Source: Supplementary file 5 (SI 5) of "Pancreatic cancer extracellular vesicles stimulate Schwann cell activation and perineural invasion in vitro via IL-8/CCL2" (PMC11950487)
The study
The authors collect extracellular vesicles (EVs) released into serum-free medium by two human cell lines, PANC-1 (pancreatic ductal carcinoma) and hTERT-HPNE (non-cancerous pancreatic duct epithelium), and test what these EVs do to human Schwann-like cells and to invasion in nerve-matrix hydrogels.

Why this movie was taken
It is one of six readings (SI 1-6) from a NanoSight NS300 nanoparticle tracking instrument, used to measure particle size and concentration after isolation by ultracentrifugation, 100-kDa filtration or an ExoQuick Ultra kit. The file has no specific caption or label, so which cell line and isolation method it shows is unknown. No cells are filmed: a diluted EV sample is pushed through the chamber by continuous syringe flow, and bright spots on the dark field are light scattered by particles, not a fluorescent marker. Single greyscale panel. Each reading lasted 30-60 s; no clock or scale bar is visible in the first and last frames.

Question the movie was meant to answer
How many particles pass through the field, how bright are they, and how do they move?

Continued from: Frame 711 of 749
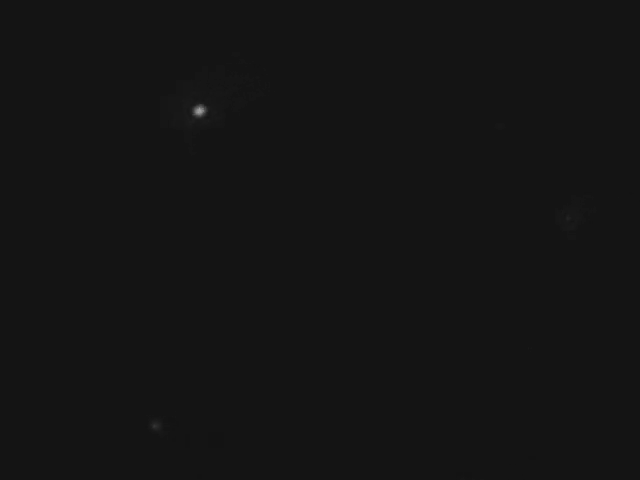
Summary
Pancreatic duct cells, either PANC-1 or HPNE, release EVs, membrane-bound packages that can carry protein and RNA to other cells. Here a dilute EV sample flows through the chamber. Syringe flow gives particles a shared drift, and water molecules add independent jostling, which is normally faster for smaller particles. Notes began at frame 255; before that only faint particles crossed, about two at a time. No clock is shown; at an assumed 25 frames per second, 749 frames is about 30 s.

The clear count reached five to six by frames 313-321, then fell to two by frame 387 as particles left or faded. Newcomers replaced them: a strong scatterer by frame 419, another by 465, and several around 589-657. Frame 711 had one strong scatterer and fainter spots, and further particles entered before the end. Sideways drift was mostly shared, but forward speeds differed. A ringed particle crossed over a third of the field between frames 339 and 419, then about a fifth by 483. Five strong scatterers flickered severalfold within a few frames, while others stayed steady. No rupture or fusion was seen.

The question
Largely answered for number, brightness and motion. About 33 moving particles could be tracked across the whole reading, roughly a dozen of them bright, with up to six at once; fainter ones were missed. Three sister readings (SI 1-3) are far more crowded and two (SI 4, SI 6) similarly sparse, but unknown dilution, camera settings and labels prevent comparing cell lines or isolation methods. Brightness ranged from saturating (frame 697) to near-invisible (465). Compact particles drifted at a mean of about 4 to 4.6 pixels per frame along the flow, but the large ringed one at only 2.7. Step-to-step fluctuations of particles seen together were uncorrelated, so they come mainly from diffusion rather than pump pulses. Size and concentration still need a scale, the true frame rate, dilution and sampled volume. Scattering cannot separate EVs from protein aggregates (PMC11477862).

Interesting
1. Five strong scatterers (first seen at frames 409, 463, 491, 581 and 655) changed total light by a typical 1.4 to 2.6 times between frames two apart, without matching changes in width, while the first strong one varied by only about 5%. They are probably tumbling, non-spherical particles or aggregates rather than round vesicles. That the flicker is particle-specific is fairly sure; the cause is less so, because the last two often alternated, which an unsteady beam might explain. Faster imaging, polarised scattering and electron microscopy could decide. If they are aggregates, they could deliver cargo differently from single EVs.

2. The large ringed particle moved about a third more slowly than the compact ones over more than 200 frames, and a faint one was about half as fast again (frames 515-537). Fluid speed probably varies with depth, so subtracting one common drift could distort sizing. Beads recorded at several focal depths could test this.

3. Faint particles moved with the flow (frame 465), and most of the visible light came from a few strong scatterers. The faint ones could be small EVs missed by counting or out-of-focus particles; the strong ones could be large EVs, lipoproteins or protein aggregates carried through isolation. Detergent treatment, a membrane dye, tetraspanin capture, a cell-free medium control and size fractions tested separately on Schwann-like cells could distinguish these.

